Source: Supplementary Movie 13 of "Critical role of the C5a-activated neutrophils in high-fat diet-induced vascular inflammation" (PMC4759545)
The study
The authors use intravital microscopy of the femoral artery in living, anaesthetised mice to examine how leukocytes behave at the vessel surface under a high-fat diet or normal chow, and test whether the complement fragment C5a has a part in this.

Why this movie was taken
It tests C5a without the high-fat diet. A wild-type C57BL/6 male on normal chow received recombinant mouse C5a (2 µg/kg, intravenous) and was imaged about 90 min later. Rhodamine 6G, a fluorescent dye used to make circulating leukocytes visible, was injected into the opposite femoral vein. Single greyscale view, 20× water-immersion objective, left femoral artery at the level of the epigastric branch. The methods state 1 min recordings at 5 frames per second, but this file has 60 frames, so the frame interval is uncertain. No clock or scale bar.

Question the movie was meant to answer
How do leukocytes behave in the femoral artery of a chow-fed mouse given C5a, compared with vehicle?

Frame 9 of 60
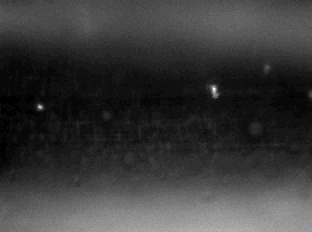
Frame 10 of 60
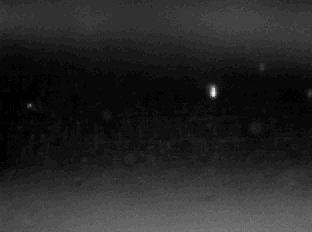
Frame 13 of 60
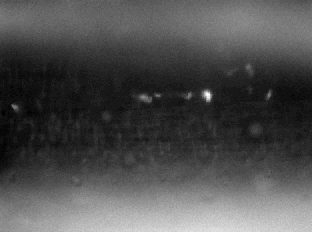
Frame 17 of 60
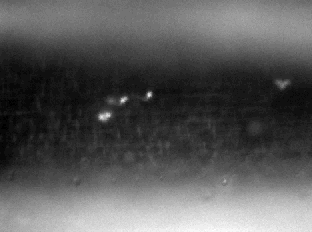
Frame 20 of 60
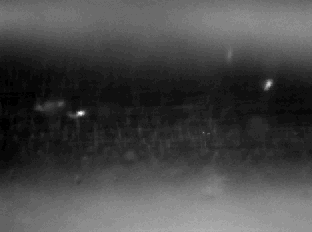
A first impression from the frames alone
Three successive rollers brake to a creep at the same place on the wall and are later released from it. Seen: the brightest roller (frames 1-14) moves fairly evenly and drops to a creep around frames 9-10. The next roller (frames 17-29) advances about a diameter per frame, then falls to about a third of a diameter at almost the same axial and lateral position in frames 27-29. The third (frames 42-56) slows there by about frame 49 and creeps until frame 56. Each leaves from within roughly one or two diameters of the same spot. The cluster of frames 39-41 and a faint body near the vessel edge in frames 20-22 also slow close by. The notes explain each slowing by that cell's own chance bonds; a shared position points instead to the wall. Inference: a patch rich in selectin or adherent platelets, a stepped endothelial border, or locally low shear near the epigastric branch. Three cells in one recording could coincide by chance, and two share a lane.

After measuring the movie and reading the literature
Rolling white cells brake at one artery spot
In one 60-frame recording of a mouse artery, all four white blood cells tracked along one narrow lane, in three separate passes, slowed to a creep within the same cell-sized stretch of wall and left it at nearly the same point; this suggests, but does not prove, that the wall there sets where they brake.

Leukocytes rolling on inflamed endothelium move in fits and starts, usually put down to chance making and breaking of selectin bonds. If the wall itself decides, different cells should brake in the same place. The first reader proposed that three rollers in this artery do so.

What cannot be tested comes first. There is no selectin or platelet stain, no flow map, no longer film and no second C5a film. A strict test of shared slow sites narrowly fails (3 of 15 tracks, p=0.055), and none of three other movies shows such a site.

The observation itself holds. I tracked the cells and registered them to the transverse striations of the wall, which drift about 5 px by the end and are not a camera pattern. The three rollers travel at about 3-11 px per frame, then creep at 1-4 px per frame between x=219 and 204. A fourth cell, moving as partner to the third, does the same. All four lane cells, in three passes, have their last slow positions at x=203.5 to 207.3, about half a cell width apart. Leaving is real: in frames 14, 49 and 56-57 a streak runs downstream.

Speeds of different passes over the same wall patch correlate at r=0.50 (p=0.002), whichever track is dropped; outside this lane the evidence is weaker (r=0.40, p=0.052). Cells elsewhere at the same moments are uncorrelated (r=-0.03), although one distant cell slows and leaves with the third roller, and no other cell was tracked while the second one crept. Two further cells pass this axial position without braking, so the feature is local across the vessel; yet both jump or leave near x=205, which hints at flow or wall shape instead.

My best explanation is a wall-fixed feature, about 60% likely, most simply a short adhesive patch. Local shear or surface shape near the epigastric branch is not excluded; lumen width is smooth there and no marked structure is visible. Chance among three passes, in a lane chosen by eye, stands at about 30%. Nothing links the site to C5a, because the vehicle movie has almost no rollers.

Figure 3c, the panel of this experiment, Figure 1, the supplement and the text read give counts, not speed or position. The principle is known: on printed P-selectin bands, cells detach and reattach downstream, and neutrophils share transmigration hotspots; patches on the cell also vary its speed. What is left is one possible arterial example of a known kind. The decisive test is a longer recording of this segment with staining and near-wall flow.

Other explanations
1. Chance coincidence of cell-intrinsic pauses (about 30%). For: rolling is saltatory; the y113 cell (f49-57) brakes and is released at x~50, where another (f8-14, about 8 px off in y) shows no matching creep; three passes only; strict test p=0.055. Against: wall memory p=0.002; braking at the end of a track is not general (movie 5 last-four/earlier speed ratio 0.90 against 0.41 here), although movie 10 gives 0.23.

2. Local flow or wall shape: branch mouth, ridge, bend (about 25%). For: recorded at the epigastric branch; two lower-lane cells leave or jump at x=207 and 203, hinting at a line across the vessel. Against: lumen width is smooth there (125-128 px), no branch visible, lower cells do not brake. Cannot be excluded without flow data.

3. Shared timing such as heartbeat, breath or stage shift (about 5%). For: R3 and the y113 cell both slow and leave in f53-57. Against: simultaneous speeds uncorrelated overall.

4. Optical or camera artefact (about 3%). Against: no fixed pattern, no duplicate frames, roller width not enlarged while creeping.

5. Cell-to-cell contact (about 2%). For: R3 and its partner travel as a pair and R1 follows a faint object. Against: R2 brakes alone.

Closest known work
Nearest opened: PMC3110418. HL60 cells on printed P-selectin lines roll along the band edge, detach and reattach on a downstream band. Same: release position set by the receptor pattern. Differs: artificial surface, in vitro. Left as new: a possible example on the wall of a living artery, in one recording and without a receptor stain.

PMC10407253 (opened, passages): neutrophils use hotspots set by uneven adhesion molecules, stiffness or junctions, and a first neutrophil prepares the site for later ones. Differs: adhesion and transmigration, not transient braking and release.

PMC5349612 (opened, passages): speed variation of rolling cells comes largely from patches on the cell. Supports the chance rival.

PMC3591208 and PMC3098847 (opened, keyword passages): same group, femoral artery; no site analysis found in the passages seen.

PMC8437435, PMC6456621 (abstracts only): transmigration hotspots.

Nine searches of open titles and abstracts found no paper mapping successive rollers to one braking site in an artery; older closed papers were out of reach.

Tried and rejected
- Fixed camera pattern, duplicated or spliced frames: rejected.
- One cell imaged twice by wall motion in f46-48: rejected, since neighbouring cells are single and only one member leaves in f49.
- Generic braking before release: not general in movies 5 and 16, but present in movie 10, where many cells are nearly stationary.
- Flow-wide slowdown: rejected on average.
- Visible wall structure at the site: looked for, none distinctive.
- Vessel-wide release line at x~205: two lower-lane cells only, not claimed.
- Site sharing in other movies: not found.

